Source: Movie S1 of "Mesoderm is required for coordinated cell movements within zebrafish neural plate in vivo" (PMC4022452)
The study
The authors film neural cell movements in living zebrafish embryos, with and without underlying mesoderm, to test whether the mesoderm has a role in shaping the neural tube.

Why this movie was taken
It is part of the basic description of neurulation, apparently in a normal embryo (the caption gives no mutation or treatment). Nuclei carry H2A-GFP (shown in grey), so each bright spot is a nucleus. It is a single-panel confocal time-lapse in the transverse plane at the level of the anterior spinal cord, with left and right sides of the neural plate and the underlying mesoderm in view. An enveloping layer covers the neural tissue. Filming starts at the neural plate stage. The white rectangle in the first frame only marks the approximate area shown in other movies. In the last frame, drawn yellow dots outline neural tissue and red dots outline mesoderm (somites and notochord). The methods usually give 5 min between stacks; the interval for this movie is not stated. No scale bar or clock.

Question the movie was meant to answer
How do the neural plate and the underlying mesoderm move and change shape during neurulation, and how do their movements compare?

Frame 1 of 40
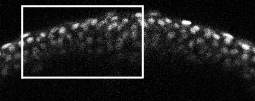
The neural plate is still a broad, shallow sheet arched over the yolk, before any visible keel has formed. H2A-GFP marks the chromatin of every cell, so tissues must be told apart by nuclear shape, position and movement. The thin, elongated nuclei along the outer surface, clearest on the flank in the close-up, probably belong to the flat enveloping layer, which covers the embryo. The rounder nuclei just beneath are deep cells, probably neural plate across most of the field: in the authors' companion close-up of what appears to be this same flank, they label such cells neural plate even far from the midline, and label the dimmer tier directly below as mesoderm. No boundary between the two is distinguishable here yet, and signal loss with depth probably makes the mesoderm look sparser than it is.

In zebrafish, neural cells are known to converge on the midline and turn inward, building a solid keel and then a rod, which opens a lumen only later. Paraxial mesoderm also converges beneath them, and fibronectin matrix joins the two tissues at later trunk stages (PMC7108867). The mesoderm could therefore give neural cells a substrate, carry them along or shape them mechanically. Following both layers together in this apparently normal embryo will show whether they move in the same direction at the same time, although correlated movement alone could not prove that one drives the other.

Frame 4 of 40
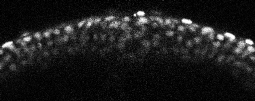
The deep cells have begun converging on the midline, sliding beneath an enveloping layer that barely moves. On the flank in the close-up, the rounder subsurface nuclei step toward the midline frame after frame, while the flattened enveloping-layer nucleus above them stays almost in place, so a cell that started beneath it now lies medial to it. On the opposite flank, at least one deep nucleus also shifts medially under nearly stationary surface nuclei. This differential motion argues against drift of the whole embryo and supports the earlier assignment of the outer flat nuclei.

The dimmer nuclei just below travel medially at the same pace, both tiers covering roughly one nuclear width since the start. Their position fits the tier labelled mesoderm in the companion close-up, so the two tissues probably set off together, although deeper neural cells cannot be excluded here. The cells probably crawl and intercalate mediolaterally; hindbrain neural plate cells do extend medially directed, actin-rich protrusions (PMC12509490), but nuclei alone cannot show them. No keel is evident yet: the plate remains a shallow arch.

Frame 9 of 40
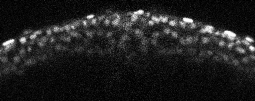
The deep cells keep converging on both flanks, and at least two levels of them are now clearly travelling, almost in step. On the flank in the close-up, one nucleus that began lateral to a stationary enveloping-layer nucleus passes below it and ends up medial to it. It belongs to the second tier rather than the row just under the surface, and it covers about nine-tenths of the distance of the subsurface nuclei that slide beneath the same cover. Nuclei deeper still move more slowly. The enveloping layer does not carry this movement, but it need not be passive: in the hindbrain this stationary layer is in intimate contact with the moving plate (PMC12509490), so it could offer a surface to move against.

Nearer the midline, the nuclei are sorting into tiers. A bright superficial row, probably neural plate, is separated in places by a darker band from a second row, which is probably the top of the mesoderm. On the flank, the authors' companion close-up labels the second tier mesoderm, so the two tissues are probably converging together. Shared direction and speed would fit either mechanical coupling or independent migration. The arch remains shallow, with no clear keel.

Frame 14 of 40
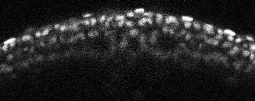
The superficial deep cells are pulling ahead of those beneath them, so convergence is becoming sheared, more strongly with depth. On the flank in the close-up, a bright subsurface nucleus travels from well lateral to directly beneath a nearly stationary enveloping-layer nucleus. Nuclei one tier down cover about three-quarters to four-fifths of that distance in the same direction, and those deeper about 60%. The difference opens because the superficial cells have sped up, while the lower ones keep their earlier pace. The upper cells are probably neural plate and the slower ones mostly mesoderm; in the companion close-up, neighbouring pairs from the two tissues stay closer, with mesoderm at about nine-tenths of the neural pace. A speed difference argues against the upper cells simply being carried at the lower tier's pace, but not against traction on it or guidance by it.

Nearer the midline, the upper nuclei are more crowded and stacked in places, as expected if incoming cells begin to thicken the plate, although no keel is clear. Below, nucleus-poor areas flank a central cluster of dim nuclei, with a faint nuclear row along their deep side. These are probably paraxial mesoderm on either side of axial mesoderm, but signal loss with depth leaves their boundaries uncertain.

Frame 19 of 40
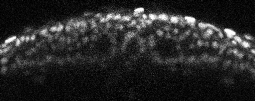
The mesoderm is now taking shape under the converging plate. On the clearer side, nuclei border a nucleus-poor core on several faces, and their deep row lies farther from the top tier than before, so the paraxial mesoderm appears to deepen as it narrows. Peripheral nuclei around a core would suit an epithelialising somite, but nuclei alone cannot show polarity. Between the two sides, the axial cluster forms an arch around a dimmer centre, probably the notochord.

Convergence remains sheared. On the flank, a superficial nucleus moves steadily from beneath the stationary enveloping-layer nucleus to well medial of it, while a nucleus one tier down covers about 60% of that distance. The lateral end of the deep row shifts medially by less still. This repeats the earlier speed difference and makes it more likely that the slower cells are mesoderm.

At the midline, neural nuclei are packed several deep just above the axial arch. Keel formation may be starting, but no clear inward bulge is visible.

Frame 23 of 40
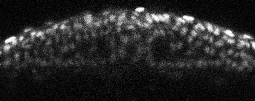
The neural cells are piling up near the midline because arrivals from the flank outpace the cells ahead of them. Beside the midline on the clearer side, three superficial nuclei close ranks: the innermost barely moves while its lateral neighbours advance, and more nuclei arrive behind them. Tissue crowded this way must thicken, spread along the body axis or shift cells out of the plane. The dim axial cluster now seems to begin slightly deeper, which would fit thickening toward a keel, but its arch has blurred and no inward bulge is definite.

On the flank, a subsurface nucleus passes from beside one stationary enveloping-layer nucleus to beneath the next, while nuclei a tier down cover roughly two-thirds of that distance. The shear therefore persists. The paraxial deep row lies somewhat farther from the surface, with its nucleus-poor core still evident, so the mesoderm probably keeps deepening as it narrows. Both tissues are changing shape together, which cannot yet show which, if either, drives the other.

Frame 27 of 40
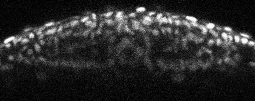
The paraxial mesoderm is pulling in its lateral edges and becoming two compact blocks beside the axial mesoderm. On the flank, nuclei in the lower tier step steadily toward the midline, those farther out faster than those ahead, and by the end they leave a nucleus-poor gap beneath the superficial row. The opposite lower edge also thins out. This trailing-edge compaction is probably how the mesoderm narrows.

Each block now has a nucleus-poor core bordered above and below by nuclei, with a thin upright row at the medial face on one side. This arrangement strengthens the somite reading, while the axial arch, sharper again, suits a notochord.

Superficial cells still slide medially under the enveloping layer faster than anything below. The outermost lower cells cover about three-quarters to four-fifths of their distance, while lower cells farther ahead cover only about half. Neural nuclei remain stacked over the axial arch, somewhat deeper than before, without a definite keel. The tissues thus narrow together, with speeds that vary by position as well as tier.

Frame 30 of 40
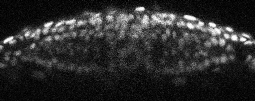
The neural plate is now clearly thickening over the midline, the strongest sign so far that a keel is starting. Its bright nuclei reach about a third deeper below the surface than at frame 23, while the superficial layer over the paraxial mesoderm thickens little. Some midline nuclei line up in short upright columns, as expected if incoming cells elongate or shift inward. The axial nuclei beneath are faint and hazy, so the outline of an inward bulge is still uncertain.

The mesoderm's outer edge has slowed on the flank in the close-up. Superficial cells slide under the stationary enveloping layer at much the same speed as before, about twice as far as the cells of the next tier, and the outermost lower cells now cover only about a third of that distance. The shear has therefore sharpened because the mesoderm is braking, not because the cells above have sped up.

The paraxial mesoderm now closes laterally: its upper and deep nuclear rows meet at a tapered edge, clear of nuclei farther out, which may be more lateral mesoderm. Its deep row sits lower, so narrowing probably still deepens it. The mesoderm seems to be consolidating while cells stream faster above it, which argues against simple passive carriage but not against guidance or traction.

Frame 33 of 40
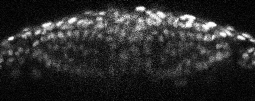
The superficial cells keep streaming toward the midline while the paraxial mesoderm draws up its lateral edge, so the shear persists. On the flank in the close-up, two subsurface nuclei, neural or prospective epidermal, slide under a nearly stationary enveloping-layer nucleus to end medial to or just beneath it. Nuclei at the mesoderm's lateral edge cover only about a third of that distance, and some also rise slightly.

That edge changes from tapered to blunter on both sides, with nuclei stacked along it. Cells there are probably packing into the outer face of a somite, although nuclei cannot show an epithelial boundary. The separate nuclei beyond the gap also move medially, more slowly than the superficial stream, so lateral mesoderm may be converging too.

A darker band now separates the superficial tier from the row below more clearly on both sides, which fits a neural–mesoderm interface, though that row could include deeper neural cells. The midline stack has deepened by roughly a further tenth to a fifth and is starting to dip below the rows beside it, so the keel is growing inward, although its lower edge is still hazy in any one frame.

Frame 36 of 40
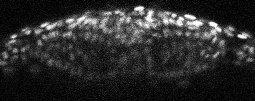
The neural plate now bulges inward at the midline, the first convincing keel. Its nuclei form a broad wedge that tapers toward the axial mesoderm and reaches deeper than the row on either side, where earlier the lower limit was hazy. Continued arrival from the flanks probably drives this thickening, although nuclei alone cannot separate cell elongation from inward movement.

On the flank in the close-up, a bright subsurface nucleus, neural or prospective epidermal, passes from lateral to a stationary enveloping-layer nucleus to beneath it. Nuclei at the mesoderm's outer edge move the same way but mostly cover only about a third of that distance, one perhaps half, so the shear persists much as before.

The paraxial mesoderm's outer face is rounding up: its upper row now turns down through a curved line of nuclei toward the deep row, around a nucleus-poor core. This continuity makes it more likely that the lateral part of the upper row is mesoderm rather than deep neural cells, and fits a forming somite.

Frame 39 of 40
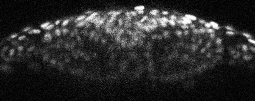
The keel is becoming better defined as neural cells keep crowding into the midline. Its nuclei now form a rounder inward bulge over the axial mesoderm, with nucleus-poorer tissue on both sides. Nuclei on its shoulders, clearest on one side, slant toward the midline, as expected if cells elongate and turn inward, though cell shape itself is not visible.

On the flank in the close-up, one subsurface nucleus moves from just beneath a nearly stationary enveloping-layer nucleus to well medial of it, and a flattened one farther out slides from beneath one enveloping-layer nucleus to beneath the next. The latter is probably prospective epidermis, so flatness alone, my criterion at the start, does not identify the enveloping layer.

The uppermost nucleus at the paraxial mesoderm's outer edge covers only about a quarter to a third of the flattened nucleus's distance, so the shear remains strong. That edge is now a steeper column of nuclei, consistent with a forming somite. Both tissues converge, but the superficial cells outrun the mesoderm, which argues against simple carriage, not against traction or guidance.

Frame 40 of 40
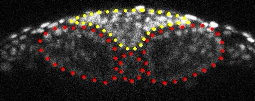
By the end of filming, convergence has produced a neural keel, but the neural tissue has not yet rounded into a rod: thin lateral wings still run out over the somites. The tissue barely changes in this last interval. What is new is the authors' outlining, which is their interpretation but agrees with the nuclear pattern. It encloses the bright midline bulge as neural, with the dim notochord directly beneath and a broad somite on each side.

The outline assigns the lateral part of the row under the dark band to mesoderm, supporting the later reading. Neural tissue ends well medial to the somites' outer faces, so superficial cells beyond it are probably prospective epidermis, and some of the flank shear I measured may be epidermis against mesoderm.

The somites' upper faces slope down alongside the keel, so the two tissues fit closely. Mesoderm could therefore guide or confine neural cells, but this movie shows coordinated, unequal convergence, not cause; removing mesoderm would test that.

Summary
Neural cells converge on the dorsal midline and accumulate into a solid keel, while mesoderm beneath them narrows, deepens and forms somites beside the notochord. The frame interval is not stated; at the usual 5 min, the movie would span about 3.25 h.

In frame 1 the neural plate is a broad, shallow arch with no distinguishable mesodermal boundary. By frame 4 deep cells are moving medially beneath a nearly stationary enveloping layer, and by frame 9 at least two tiers are converging almost in step. From about frames 10–14 the superficial cells speed up and outrun those below. From frames 19 to 27, paraxial mesoderm deepens around nucleus-poor cores and pulls in its lateral edges, flanking a probable notochord, while neural nuclei crowd over the midline. Midline neural tissue thickens steadily from about frame 20, clearly by frame 30, and an inward bulge is convincing at frame 36. By frame 40 the keel fits between broad somites, with thin lateral neural wings remaining. Crawling, intercalation and cell elongation probably contribute, but nuclei alone cannot show them.

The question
Largely answered for movement, not for cause. Both tissues converge during the same period but change shape differently: midline neural tissue becomes about two and a half times as deep (frames 14–39) while the superficial layer over the somites thickens much less, and the mesoderm becomes two deep blocks with blunt outer faces (frames 19–40).

Their speeds match at first and then separate. Through frame 9, the upper mesoderm tier on the flank moves at about nine-tenths of the superficial pace or more, and the authors' companion close-up, which appears to show this flank, likewise labels neural and mesoderm cells moving together. Superficial flank cells then quicken by roughly half, while lower cells keep their pace until about frames 27–29; the lower tiers cover about half to four-fifths of the superficial distance. After that the mesoderm's outer edge slows and covers about a third.

The final shapes are clear, because frame 40 is outlined by the authors. The late speed comparison is weaker as a neural–mesoderm comparison, because some fast flank cells are probably epidermis by then. The movie cannot show whether mesoderm drives or guides neural movement.

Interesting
1. The tissues thicken mainly toward the yolk. The midline surface rises slightly while the keel, axial mesoderm and somites' lower edges sink, so whole-embryo drift cannot explain it. The enveloping layer may confine them, or yolk may simply yield more easily. The pattern is fairly sure; the cause is a guess. Laser-cutting the enveloping layer while tracking tissue depth would test it.

2. The mesoderm's outer edge brakes on both flanks, near frame 27 on one and a few frames later on the other, as its outer face packs and a gap opens beside it; the superficial cells keep moving fast. Somite formation may halt convergence there. The slowing is fairly sure, its cause a guess. In the later trunk, fibronectin adhesion between the two tissues resists neural convergence (PMC7108867), so the shear here might act as drag or traction; tracking both tissues with matrix adhesion reduced would test it.

3. A few large, dim nuclei lie beneath the mesoderm's deep row and stay within about one or two nuclear widths sideways from about frame 16, while cells above travel much farther; late on they shift slightly outward. They are probably yolk syncytial nuclei, which would mean that the mesoderm is not simply carried by the yolk surface. The movement is visible, the identity uncertain; a yolk syncytial nuclear label would test it.

4. Nuclei lateral to the somites form a separate cluster, beyond a clear gap in frame 33, with a loosely ring-like arrangement on one side in frame 40. They could be intermediate mesoderm, including pronephric precursors. The cluster is visible, but its identity is speculative; a pax2a reporter and a membrane marker would test it.

